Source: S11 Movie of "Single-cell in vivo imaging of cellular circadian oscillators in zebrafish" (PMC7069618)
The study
The authors made a zebrafish line in which the promoter of the clock gene nr1d1 drives a short-lived nuclear fluorescent protein (Venus-NLS-PEST, VNP), and imaged it in single cells of live larvae.

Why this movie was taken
It is one of six fish (fish 1) from a cross of Tg(nr1d1:VNP) with Tg(xops:nfsB-mCherry), which marks rod-like cells in red, so that rod-like and other pineal cells could be compared. Raised in 12 h light/12 h dark. Two-photon stacks of the pineal gland, dorsal view. Seven panels, left to right: 3.5, 4.0, 4.5, 5.0, 5.5, 6.0 and 6.5 dpf, the same fish every 12 h (.5 = dusk, .0 = dawn). Playback appears to step through depth (66 frames), not time; direction and step size are not given. Green is presumably VNP; no red is evident in the two frames checked. Stacks were computationally aligned, which probably explains the tilted, cut-off panel edges. No scale bar or clock visible.

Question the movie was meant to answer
How does nr1d1 reporter signal in pineal cells compare between ages and times of day, and between rod-like and other cells?

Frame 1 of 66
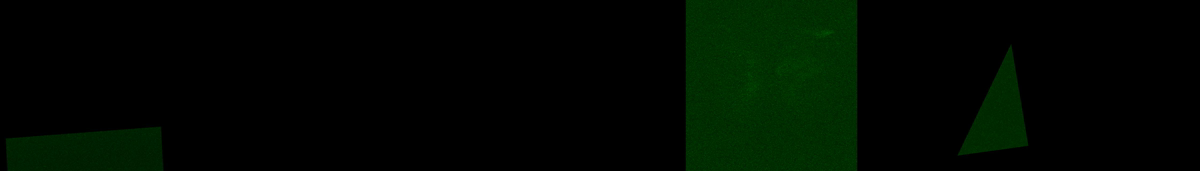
The pineal gland sits just beneath the skin on top of the larva's head, where no bony skull roof has formed yet at these ages [PMC5102434], and holds rod-like and cone-like photoreceptors along with projection neurons [PMC4958332]. Its photoreceptors sense light directly and carry their own circadian clocks, which time nightly melatonin production. In vertebrate clocks generally, CLOCK/BMAL activates nr1d1, whose protein represses bmal genes, forming a stabilising loop. Here the nr1d1 promoter drives VNP: the NLS concentrates it in nuclei, so single cells can be resolved, and the PEST sequence speeds its degradation, so brightness follows recent promoter activity with some delay. The experiment samples one fish at successive dusks and dawns from 3.5 to 6.5 dpf, asking how each cell's daily rhythm and any developmental rise combine, and whether rod-like cells differ from their neighbours.

At this end of the stack, no pineal cell shows recognisable reporter expression. The 5.5 dpf dusk section contains only faint, diffuse wisps and one slightly brighter streak, without round nuclei, so it probably lies just outside the gland, in overlying or underlying tissue. The 3.5 and 6.0 dpf sections show featureless background in fragments; elsewhere, black most likely means no aligned data, not a silent promoter. Ages and times of day therefore cannot yet be compared, and no mCherry-marked rod-like cells are evident.

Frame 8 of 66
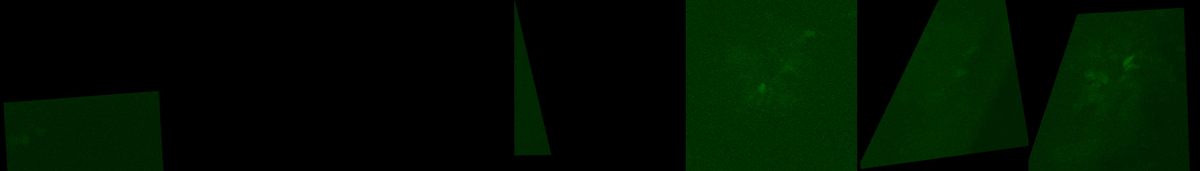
The section is reaching the first signal-bearing tissue around the pineal gland. Because these are steps through depth, the brightening means structures are entering the optical plane, not that cells are switching on nr1d1. At 6.5 dpf dusk, an elongated bright structure with a fainter strand beside it, plus softer patches, appears as the tilted section sweeps in. At 5.5 dpf dusk, one compact spot emerges and could be a first VNP-positive nucleus.

The streaks are too elongated to be typical round photoreceptor nuclei. They may be flattened nuclei in the overlying or neighbouring tissue, or autofluorescence, for example from pigment cells. The patches could be blurred signal from gland cells just out of focus.

At 6.0 dpf dawn the signal is weaker than at 6.5 dpf dusk. That might reflect the daily rhythm, but different tissue sampled by the tilted sections could explain it equally well. The 3.5 dpf section has only a faint patch, and the 5.0 dpf sliver is featureless. No rod-like cells can be identified yet.

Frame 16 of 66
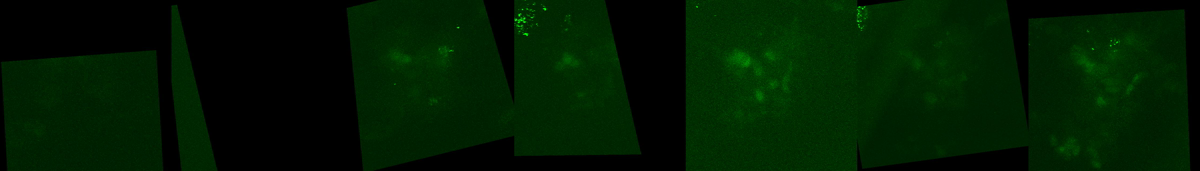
More cells with VNP-like signal now enter the section, probably at or near the gland's edge, though some may lie in the overlying tissue. At 5.5 dpf dusk, the lone spot is succeeded by a cluster of rounded, nucleus-sized bodies beside a curved strand. At 6.5 dpf dusk, the earlier bright streak fades, but another elongated body sharpens alongside softer, rounder ones, so elongated and rounded cells lie at overlapping depths here. A separate, scattered group of dim cells also appears at 6.5 dpf, beyond the main cluster.

At 4.5 and 5.0 dpf, soft patches appear alongside brighter grains. The grains, also present at 6.0 and 6.5 dpf, are much smaller than nuclei and occur at both dusk and dawn, so they are probably autofluorescent or reflective pigment-cell granules rather than reporter.

The 6.0 dpf dawn section now covers most of its field, yet its rounded bodies are dimmer than at 5.5 and 6.5 dpf dusk. That fits daily variation better than before, but depth and background still differ. The 3.5 dpf section remains nearly blank, the 4.0 dpf sliver is uninformative, and no mCherry is evident.

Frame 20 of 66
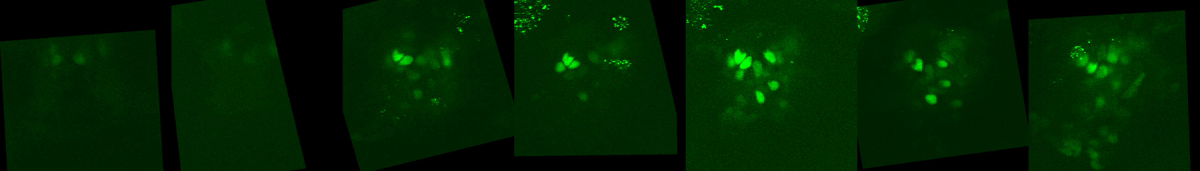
The section has now entered a population of VNP-positive cells, probably in the pineal gland itself. From 4.5 to 6.0 dpf, blurred bodies sharpen steadily into compact, oval, nucleus-sized signals, as expected of an NLS reporter. A tight group of two to four nuclei recurs at these ages, with a separate nucleus further along at several of them. This suggests the same cells are being revisited across days and keep nr1d1 transcription active. Neighbours differ in brightness, which could mean different promoter output, reporter turnover or depth.

The 5.5 dpf dusk nuclei look brightest, but those at 5.0 and 6.0 dpf dawn are also strong, and 6.0 dpf now rivals 6.5 dpf dusk. The earlier reading that dim 6.0 dpf nuclei supported a daily rhythm is therefore weakened; depth explains much of it.

At 3.5 dpf only a few faint nuclei emerge, and at 4.0 dpf only soft patches. A developmental rise is possible, but these sections may not yet be at matching depth. Rod-like cells remain unidentified.

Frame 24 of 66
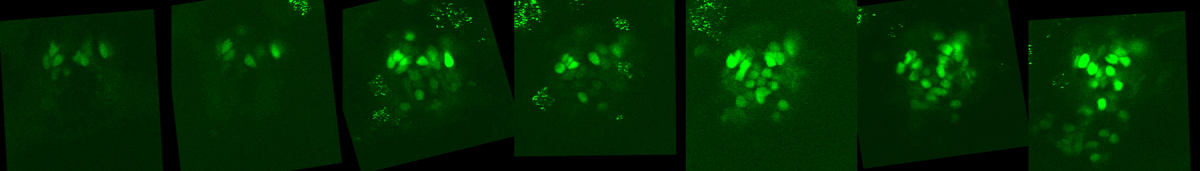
The plane is now well inside the pineal cell population, and VNP-positive nuclei are in focus at every age. At 3.5 dpf dusk there are several dim nuclei, so some cells already express nr1d1 by then. At 4.0 dpf dawn an outlying nucleus is brighter than its apparent counterpart at 3.5 dpf, and a similarly placed one at 4.5 dpf dusk is brighter still. If this is one cell, its reporter output rises across both day and night, as a developmental increase would predict.

From 4.5 dpf onward, strong signal covers less area at each dawn (5.0, 6.0 dpf) than at the dusks on either side of it, although 6.0 dpf dawn exceeds 4.5 dpf dusk and the brightest nuclei are near the display limit at all these ages. A daily rhythm on a rising baseline is plausible. Depth still matters, because the lone bright nucleus at 6.0 dpf dims while dimmer neighbours crowd in.

More positive nuclei at later ages could mean recruitment or simply better detection. The scattered group at 6.5 dpf may lie outside the gland. No mCherry is evident.

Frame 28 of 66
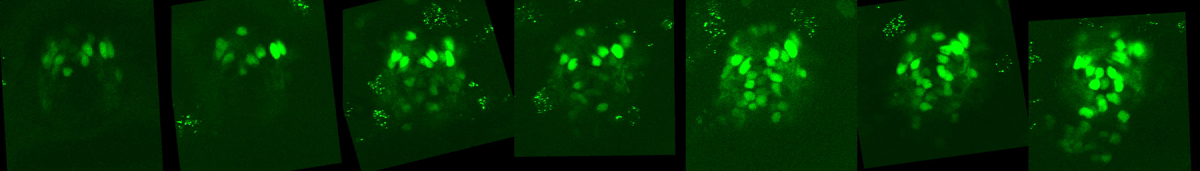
The section moves further into the pineal, where neighbouring cells clearly run nr1d1 at different levels. At 6.5 dpf dusk, as more nuclei come into focus, a dim one sits directly beside bright ones, so depth alone is unlikely to explain the difference. Promoter strength, clock phase or cell type could. The brightest nuclei look saturated, which hides differences among them.

The outlying "nucleus" I followed earlier is better read as two adjacent cells: it resolves into a close pair at both 3.5 and 4.0 dpf. The pair is far brighter at 4.0 dpf dawn than at 3.5 dpf dusk, still favouring a developmental rise, while most of their neighbours remain dim. The rise therefore seems uneven between cells. Strong nuclei at 5.0 and 6.0 dpf dawn show that some cells keep high reporter then, although dusk populations remain brighter overall.

At 6.5 dpf, newly focused nuclei partly bridge the gap to the scattered group, so some of it may belong to the gland. Rod-like cells remain unidentified.

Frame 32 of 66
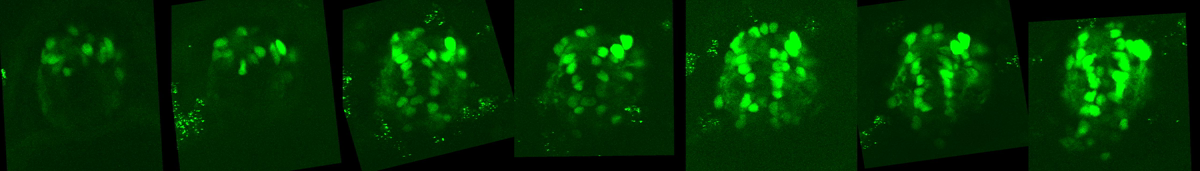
The section now reaches a level where the pineal's architecture shows. From 4.5 dpf onward, VNP-positive nuclei fall into two rows joined by an arc at one end, clearest at 5.5 and 6.0 dpf, around a darker centre. In fish pineals generally, photoreceptors send outer segments into a central lumen, so this zone is probably lumen, or outer segments, which an NLS reporter would leave dark.

This shared landmark makes ages easier to compare. The rows are brighter and fuller at 5.5 dpf dusk than at 5.0 or 6.0 dpf dawn, strengthening the case for a daily rhythm. At 3.5 dpf a faint rim outlines a gland-like area, but distinct nuclei occupy mainly one end, and 4.0 dpf is similar. Thus the later rows probably reflect cells raising nr1d1 expression as the gland matures, although new cells could contribute.

The dim 6.5 dpf nucleus now fades as its plane passes. It was brightest at the start of this interval and, even then, clearly weaker than its saturated neighbours, so a real difference in reporter level between adjacent cells remains likely. Rod-like cells remain unidentified.

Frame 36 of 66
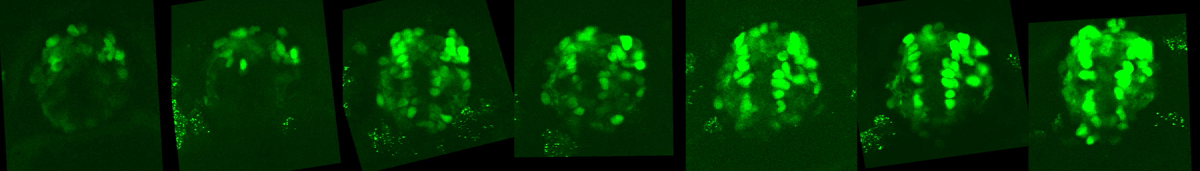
The section passes through mid-gland, where VNP-positive cells form an outer shell as well as the inner rows. At 4.5 and 5.0 dpf dim nuclei round out the perimeter, and at 6.0 and 6.5 dpf a second group sharpens lateral to one row. The rows may be photoreceptors facing the lumen and the shell another cell class, but position alone cannot tell.

At 3.5 dpf a faint rim encloses a nearly full-sized, round gland, yet distinct nuclei remain mainly at one end; 4.0 dpf is similar. This favours existing cells raising nr1d1 expression over growth alone, though the rim could be autofluorescence.

A nucleus-sized dark gap persists among saturated cells at 6.5 dpf, possibly a cell with little reporter.

One correction: the brightest row at 6.0 dpf dawn now approaches that at 5.5 dpf dusk, whose background is also higher, so that pair supports a rhythm less strongly. Signal at 5.0 dpf dawn is far below 5.5 dpf dusk, but covers only about 8% less area than at 4.5 dpf dusk. A flat night followed by a rise through the day would fit a rhythm on a developmental climb better than a clear dawn trough. No mCherry is evident.

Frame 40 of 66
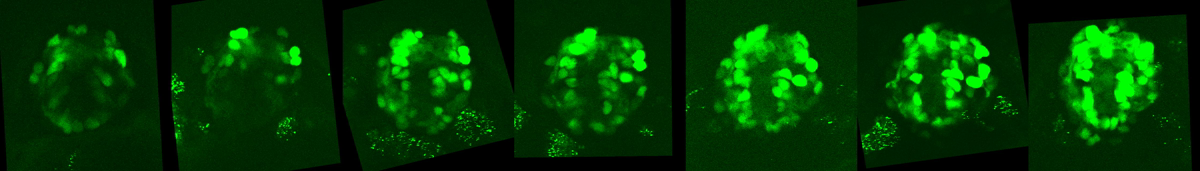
The section reveals that nr1d1-expressing cells enclose the pineal's dark centre rather than merely flanking it. At 6.0 dpf dawn, dimmer VNP-positive nuclei come into focus and join the far ends of the two rows; similar arcs appear at 5.5 and 6.5 dpf. This fits photoreceptors arranged around a lumen, though cell identity is still unproven.

At 3.5 dpf dusk, the faint rim resolves into separate nucleus-sized bodies, with dim elongated ones pointing inward. This corrects my autofluorescence caution: the rim is probably weakly VNP-positive cells, so low-level expression is already widespread.

At 4.0 dpf dawn most of that perimeter is nearly dark, yet two small groups at one end are very bright. Most cells may thus follow a dusk-high rhythm early, while a few rise strongly or keep high output through dawn; differing depth remains possible. Comparably placed bright groups at 4.5 and 5.0 dpf suggest the same high expressors. Without mCherry, they cannot be called rod-like.

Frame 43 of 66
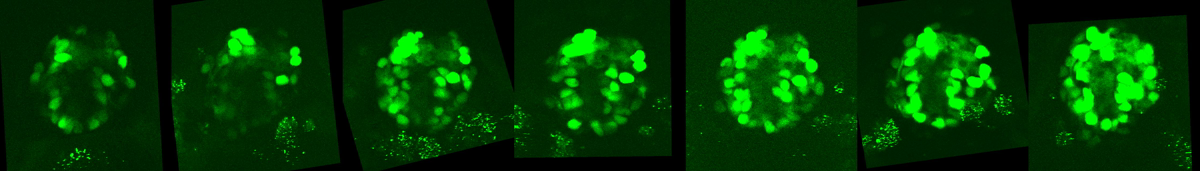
At 4.0 dpf dawn, nr1d1 reporter output is very uneven between pineal cells. A nucleus just inside the bright lateral pair sharpens into strong signal, while most of the perimeter stays weak. Those weak cells are detectable but not sharply focused, so their level cannot be judged yet. At 3.5 dpf dusk, by contrast, separate VNP-positive nuclei come into focus around the rim, including its far end, and at 4.5 dpf dusk that perimeter is well filled.

The newly sharp cell has similarly placed bright counterparts from 4.5 to 6.0 dpf, so it is probably another persistent high expressor. Its output may cycle too, but saturation could hide that.

At 5.0 and 6.0 dpf dawn, more nuclei sharpen along the rows and far end, so dawn expression is much broader than at 4.0 dpf, as a developmental rise predicts. At this depth 5.0 dpf dawn matches 4.5 dpf dusk and 6.0 dpf dawn matches 5.5 dpf dusk, so a daily rhythm is not visible here from adjacent ages alone. No mCherry is evident, so rod-like and other cells cannot be compared.

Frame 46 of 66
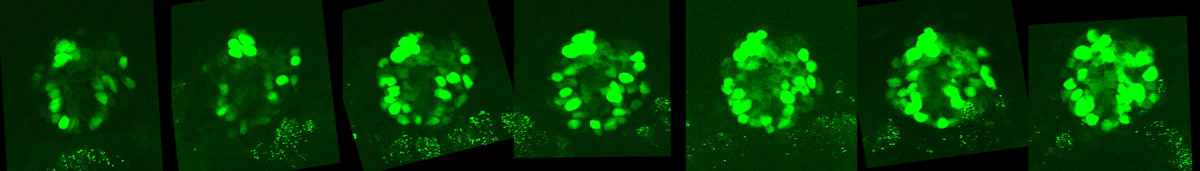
The section reaches a level where even the young gland shows cells arranged around the lumen-like centre, and expression at 4.0 dpf dawn proves broad. Weakly VNP-positive nuclei there sharpen into two rows, brightest toward the far end, so part of the perimeter's earlier faintness was depth.

These nuclei still look somewhat dimmer than the comparable rows at 3.5 dpf dusk, while the compact group at one end and the lateral cells stay much brighter at 4.0 dpf. A modest daily rhythm in most cells, with a few strong expressors rising early, remains plausible, but the difference between cells looks like a wide range of outputs rather than a sharp division.

At 6.5 dpf, diffuse signal joins nuclei near one end and strengthens toward the lateral row. It is probably reporter in cell bodies or processes, or blur from saturated nuclei, rather than additional nuclei. Rod-like cells remain unidentified.

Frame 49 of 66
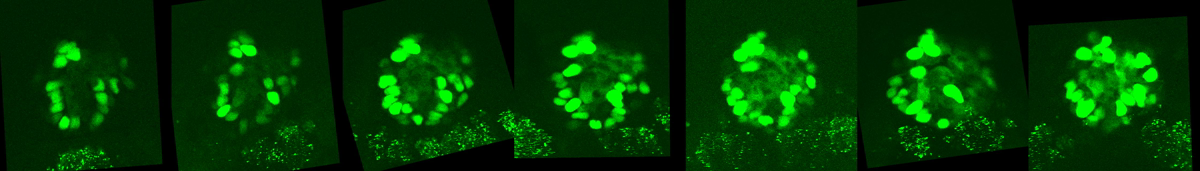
The section passes from the outer shell of pineal cells into the inner ring, where nr1d1 output still varies widely between neighbours. At 6.0 dpf dawn the lateral VNP-positive nuclei fade, one beside the compact end group sharpens into a strongly positive cell, and a bright fused body loses its lower part, leaving a teardrop-shaped signal. It was probably two overlapping cells.

Between the nuclei, diffuse signal forms a mesh around a dark, nucleus-sized hollow. Blur alone would hardly leave such a structure, so some VNP probably lies in cell bodies or processes, as can happen when strong expression outpaces nuclear import; the hollow may be a cell with little reporter.

At 4.0 dpf dawn, two row nuclei now approach the brightness of the strong end group. The row's dimness relative to 3.5 dpf dusk therefore does not apply to every cell, and my earlier dusk-high, dawn-dim reading is weakened; fewer bright cells, rather than uniformly dim ones, may explain it. No mCherry is evident.

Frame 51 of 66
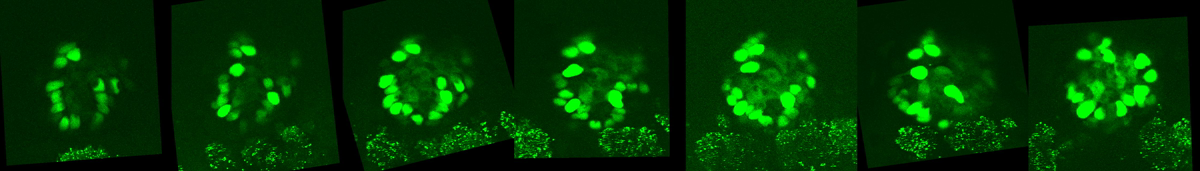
Further along the inner ring, a strongly nr1d1-expressing cell just inside the compact end group comes into fuller focus. At 4.0 dpf dawn its nucleus goes from moderate to near-saturated VNP signal, and similarly placed cells enlarge at 5.0, 5.5 and 6.0 dpf. If they are one cell, its output is high at three dawns and one dusk. At 3.5 dpf dusk there is no clear counterpart, and at 4.5 dpf dusk the nearest strong cell sits further out, at the head of a row, so following one cell across every age is uncertain. An early, cell-specific rise fits, although saturation could mask cycling and depth could hide the cell at 3.5 dpf.

At 6.0 dpf dawn the end group separates into two distinct nuclei as a third fades out of focus, and the dim lateral shell recedes. A thin strand reaches from the bright inner cell toward that shell, supporting some VNP in processes. The teardrop keeps its tapering tail throughout, so it may be one elongated cell rather than simply an overlap remnant. The nearby hollow gives way to a dim cap, weakening my reading of it as a low-reporter cell. Rod-like cells remain unidentified.

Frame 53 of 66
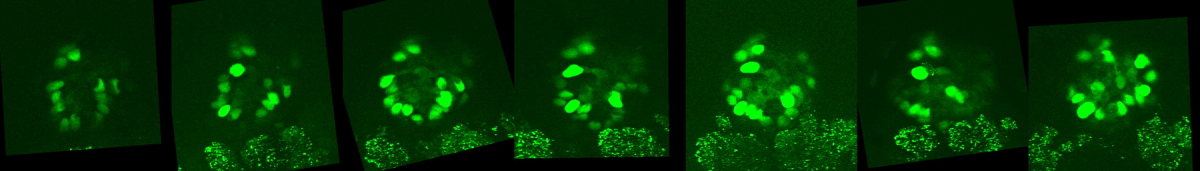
At 6.5 dpf dusk, one strongly nr1d1-expressing pineal cell shows what looks like photoreceptor polarity. From its bright nuclear region in the end group, a thin process runs inward to a soft bulb near the gland's centre, and this arrangement persists through the interval, so chance overlap is less likely. In fish pineal photoreceptors generally, an apical process carries the inner and outer segments into the lumen; the bulb is probably that apical part, filled by VNP that escaped nuclear import. A projection neuron's neurite or a neighbour's cell body remains possible. This corrects my expectation that an NLS reporter would leave the centre wholly dark.

As outer nuclei leave focus, one fused mass at 6.5 dpf divides into a saturated round nucleus and a dimmer partner, most likely two cells. At 4.0, 5.0, 5.5 and 6.0 dpf the inner high expressor stays bright while the end group fades, so it is centred further along the stack. At 3.5 dpf no counterpart has appeared. Rod-like identity remains unresolved.

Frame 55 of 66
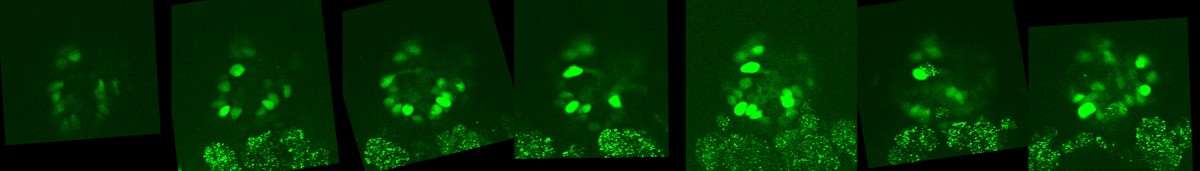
The section is leaving the main ring of nr1d1-expressing cells and approaching a granule-bearing layer at the gland's border. Most VNP-positive nuclei dim together at all ages, a focus effect rather than clock regulation. Speckled granules spread beside the inner high expressor at 6.0 dpf dawn and across a rim nucleus at 6.5 dpf dusk. There they are sharp while the nucleus blurs, so they probably belong to a pigment cell just beyond it. If these are skin pigment cells, the stack is moving toward the surface.

At 6.5 dpf the inward process and its bulb fade together with their nuclear region, compatible with one polarised cell. One saturated round nucleus outlasts its dimmer partner, supporting two cells.

The inner high expressor persists at 4.0, 5.0, 5.5 and 6.0 dpf, with an inward strand at 5.0 dpf dawn. At 4.5 dpf dusk the strong cell heading the adjoining row carries a similar strand, so it may be the same cell in a slightly different place. Very bright nuclei also remain visible over more depth. No mCherry is evident.

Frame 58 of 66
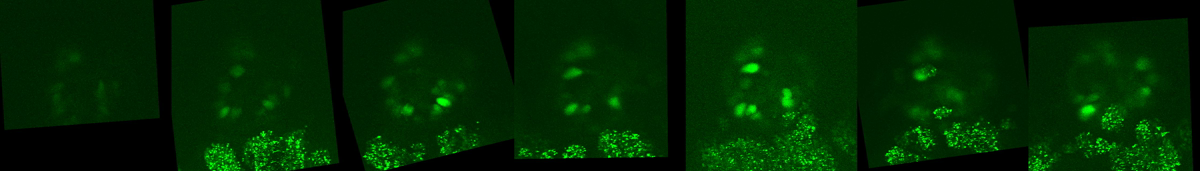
The section is now leaving the pineal gland, and its VNP-positive nuclei fade at every age as they drop out of focus, not because nr1d1 transcription falls. The brightest remaining nuclei are at 4.5, 5.5 and 6.5 dpf dusk, but signal at the 5.0 and 6.0 dpf dawns covers about as much area as at 4.5 dpf, and 3.5 dpf dusk fades first of all. Brighter cells stay visible longer and depths may not match, so this end of the stack says little about time of day.

At 6.5 dpf, granules beside the brightest nucleus fill out into a compact, cell-sized cluster as the rim nucleus they overlapped fades. This strengthens the view that they belong to a separate cell, probably a pigment cell, and do not report nr1d1. The 3.5 dpf crop may simply exclude such cells.

Next to that bright nucleus, an initially dimmer elongated body comes to match or exceed its neighbour, so ranking neighbouring cells from one section is unsafe. No mCherry is evident.

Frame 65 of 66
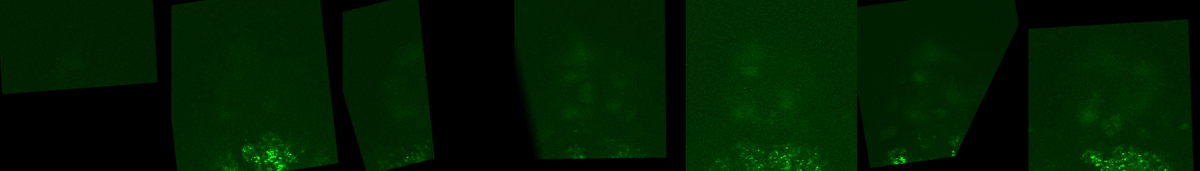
The imaging plane has now left the pineal gland, so its nr1d1-expressing cells remain only as out-of-focus glow. VNP-positive nuclei fade steadily and lose their outlines at every age, including the 4.5 dpf high expressor, which dims before alignment crops it away. That is a depth effect and says nothing about reporter degradation.

As the gland blurs, a few faint, oval, nucleus-like bodies come into focus at 5.0 and 6.0 dpf dawn, over and beside it. They are probably cells of another layer next to the gland, perhaps skin, either with weak VNP or autofluorescent.

Granule-bearing cells also thin out. At 4.0 dpf their flanking clusters disappear and the central one shrinks, so the plane is passing through this layer too. At 6.0 dpf, granules over a strong nucleus disappear while its glow lingers, again pointing to separate, probably pigment-cell, material.

Faint glow at the 5.0 and 6.0 dpf dawns lasts about as long as at 5.5 and 6.5 dpf dusk, so persistence at this end does not favour either time of day. The weaker glow at 3.5 and 4.0 dpf fits a developmental rise, though depth could contribute. Without visible mCherry, the rod-like comparison stays unanswered.

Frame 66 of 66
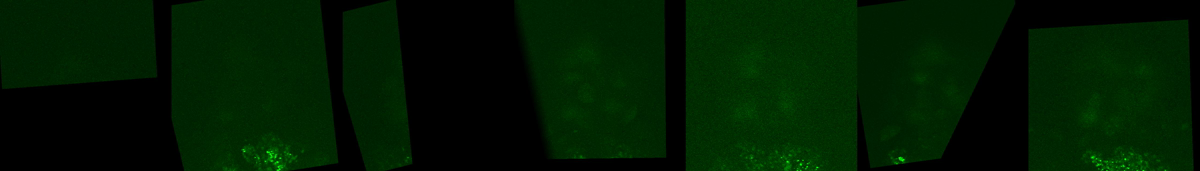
The pineal cells' state does not visibly change in this last step. The plane moves slightly farther from the gland, and its VNP-positive nuclei at 5.0 to 6.5 dpf persist only as soft, dim glow, too blurred to rank cells or times of day. Faint oval bodies of a neighbouring layer become a little clearer at 5.0 and 6.0 dpf as that glow declines. Granules thin out at 5.5 dpf but stay sharp at 4.0 and 6.5 dpf while the nuclear glow is blurred, again placing them in a separate layer, probably pigment cells. Their loss at 4.5 dpf, and of one cluster at 6.0 dpf, mostly reflects the shrinking aligned crop.

Across the whole stack, the best-supported reading is that nr1d1 output rises unevenly with age, with a few cells strong by 4.0 dpf and most of the ring filled from 4.5 dpf. A dusk-high rhythm is plausible, mainly because the large gains come between dawn and dusk, whereas from dusk to the next dawn strong cells increase little or become fewer. Saturation and unmatched depths limit this. Without visible mCherry, the movie cannot show whether the strong expressors are rod-like.

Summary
Pineal cells carry their own clocks. CLOCK/BMAL is known to activate nr1d1, whose protein represses bmal genes. VNP concentrates in nuclei and degrades quickly, so its brightness follows recent nr1d1 promoter activity with some delay. The 66 frames step through depth in one gland shown at seven ages, so brightening and fading along the movie reflect focus, while changes over time must be read between panels.

The stack enters the gland around frames 16–24, crosses a ring of VNP-positive cells around a dark, probably luminal centre (frames 32–53), and leaves by about frame 65, where a granule-bearing layer and a few faint cells of another layer appear. At 3.5 dpf dusk, many cells around the ring already express weakly. At 4.0 dpf dawn, a few cells are very bright while most remain weak. From 4.5 dpf dusk the ring is broadly filled, and 6.5 dpf dusk is among the brightest. Clearly positive nuclei number roughly 25 at 3.5 and 4.0 dpf, 50 at 4.5 and 5.0 dpf, and 55–65 from 5.5 dpf. Output thus rises with age, unevenly between cells. The rise is stepped: the large gains fall between dawn and dusk, with little gain or some loss by the next dawn, suggesting a daily rhythm on this rise.

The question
Partly. The age comparison is clearest: frame 43 shows weak, widespread expression at 3.5 dpf, a few strong cells at 4.0 dpf, and a fuller, brighter ring from 4.5 to 6.5 dpf. Time of day is less certain. Over the whole stack, strong nuclei number roughly 10, 15, 31, 34, 53, 36 and 48 from 3.5 to 6.5 dpf, the steps a dusk-high reporter rhythm on a rising baseline would give. A second fish of the same cross shows similar steps (0, 6, 19, 14, 34, 30, 49). A separate fish imaged every two hours at 5.0 dpf has a pineal signal that rises, peaks about 12–14 h after the first stack and falls. But single depths mislead: at frame 53 the 5.0 and 6.0 dpf dawns look dimmer than the dusks around them, whereas at frames 43–46 they match or exceed the preceding dusk. Saturation, background differences, unmatched depths and only two times per day limit this. The rod-like comparison is not answered: no mCherry is evident, so strong expressors cannot be assigned to either class.

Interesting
1. A cell just inside the compact end group is strong at 4.0, 5.0 and 6.0 dpf dawn and at 5.5 dpf dusk, while many ring neighbours are dimmer (frame 53). It may have a high baseline, a shifted phase or slower reporter turnover. Its recurrence is suggestive, but no equally clear counterpart sits in that place at 4.5 or 6.5 dpf dusk, so cell identity across days and the cause are uncertain. Unsaturated imaging every one to two hours, with tracked nuclei and mCherry, would separate these.

2. At 6.5 dpf a bright cell appears to send a process toward the dark centre, ending in a soft bulb (frame 53). This could be a photoreceptor's apical process containing VNP that escaped nuclear import. Confidence is moderate to low. Membrane, outer-segment and neuronal markers would test it.

3. Strong cells emerge by 4.0 dpf in restricted positions, before most of the ring brightens (frame 43). Earlier maturation, cell type or unequal transgene expression could explain this; the pattern is moderately secure in this one fish. Lineage tracing, comparison across fish and nr1d1 in situ hybridisation could distinguish them.

